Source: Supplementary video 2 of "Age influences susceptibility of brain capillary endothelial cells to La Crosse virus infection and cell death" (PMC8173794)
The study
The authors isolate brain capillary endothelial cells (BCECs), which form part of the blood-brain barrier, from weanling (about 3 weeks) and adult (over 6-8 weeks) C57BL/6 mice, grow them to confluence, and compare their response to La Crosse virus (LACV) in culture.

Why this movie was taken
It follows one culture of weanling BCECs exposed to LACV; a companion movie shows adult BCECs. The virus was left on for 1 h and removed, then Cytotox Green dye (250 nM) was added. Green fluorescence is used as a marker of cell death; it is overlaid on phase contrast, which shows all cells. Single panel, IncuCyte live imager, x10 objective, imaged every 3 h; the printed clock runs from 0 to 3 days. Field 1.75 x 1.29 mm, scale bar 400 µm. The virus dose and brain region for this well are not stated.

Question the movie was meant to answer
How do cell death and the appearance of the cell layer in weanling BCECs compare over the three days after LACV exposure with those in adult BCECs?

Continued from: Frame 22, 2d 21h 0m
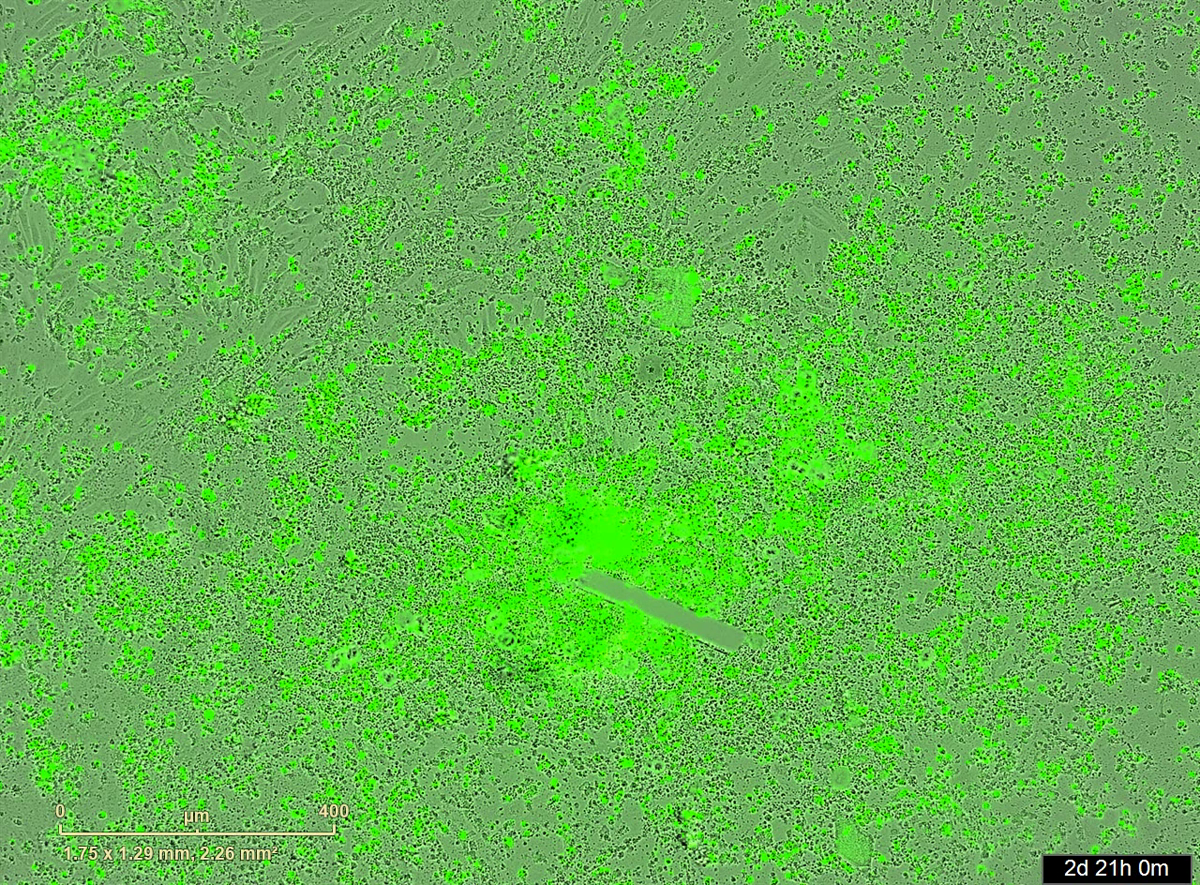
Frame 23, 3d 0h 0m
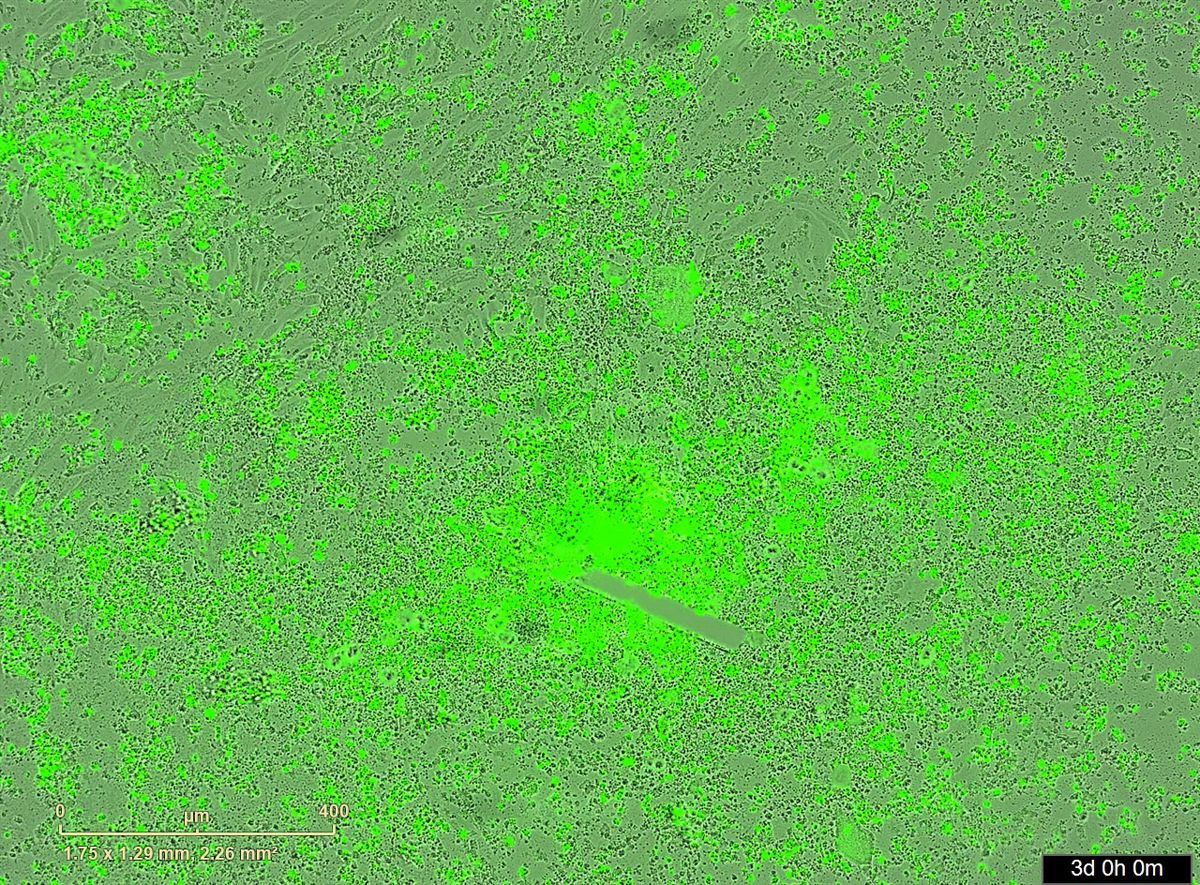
The weanling endothelium ends the three days as scattered survivors, no longer a continuous visible layer. Elongated cells in the upper left and along the top keep their shape and mostly exclude Cytotox Green, and a few outlines show in the clearing between the upper-left group and the centre. Elsewhere the open gaps between loose bodies are mostly smooth, so the cells once there have probably detached or become too flat to see.

Over these last 3 h, membrane-compromised material mainly rearranges, covering about 22% of the field. Dye-positive bodies extend to the right of the mass above the rod, while signal beneath it becomes less solid, so the gain there at 69 h was probably partly settled or out-of-focus material. Dark clumps disappear near the centre and appear elsewhere, but the larger round cells left of the rod stay put.

Death is therefore widespread but uneven, and it built up gradually with no terminal wave of lysis. Cells beneath the densest material remain hidden, and neither infection nor barrier function is reported, so this well alone cannot attribute the death to LACV or to age.

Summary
Brain capillary endothelial cells form the blood-brain barrier as a flat, junction-linked layer. LACV replicates in the cytoplasm and can kill such cells or be restrained by them. Cytotox Green reports loss of membrane integrity, not infection. At 0 h, spindle-shaped cells ran in streams across the field beneath many small round bodies, with about 3% of the area dye-positive. By 9 h this was about 8%, mostly beside the rod-shaped debris and in older clusters, while the streams were still visible. Between 12 and 27 h most streams disappeared, and smooth gaps between the loose bodies show that covering does not explain all of this: many cells probably detached or flattened. Dye-positive area reached about 13% at 24 h and then climbed more slowly, without a late burst, to about 22% at 72 h, although floating material also shifted and resettled. Elongated, dye-excluding cells, fewer and broader than at the start, persisted in the upper left and along the top. Death was therefore widespread but uneven.

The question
This movie gives the weanling side, and the companion adult movie allows a cautious comparison. With the same threshold above the haze, dye-positive area grew from about 3% to 22% in the weanling culture but only from about 6% to 9% in the adult one. Adult spindle outlines faded gradually over the three days, whereas the weanling streams were lost mostly between 12 and 27 h. The pair therefore supports greater death in weanling cells, in line with a later report that weanling cells are more prone to LACV infection and bystander death (PMC10195820). It remains one well against one: the weanling well visibly starts with far more loose bodies, display settings may differ, and fading outlines alone are not death. Attributing the death to LACV needs uninfected wells of both ages, a matched dose and replicates, with dye-positive nuclei counted against total cells.

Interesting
First, attached spindle cells largely exclude dye while nearby loose bodies take it up, and the visible layer is lost faster than local dye uptake rises. Endothelial cells may detach before their membranes fail, or many bodies may be remnants of the isolation. I am confident of the pattern, not the cause. Washing before infection, adding nuclear and CD31 labels, and staining for active caspase-3 would separate these.

Second, some cells in the upper left and along the top outlast the loss of the layer and become broader, as if spreading into vacated space. They could be uninfected, protected by interferon, or infected without lysing; they might even be contaminating pericytes or fibroblasts. Confidence in the cause is low. Staining for LACV antigen, CD31 and PDGFRβ, with and without interferon-receptor blockade, would test this.

Third, a compact, textured patch above the centre stays roughly in place and becomes clearly more dye-positive by 42 h. Its increasingly straight edges and square corner suggest a flake of debris that traps dead material, but a tissue fragment dying late is also possible. The change is clear, its identity speculative. Higher-magnification imaging with collagen IV and CD31 staining would help.

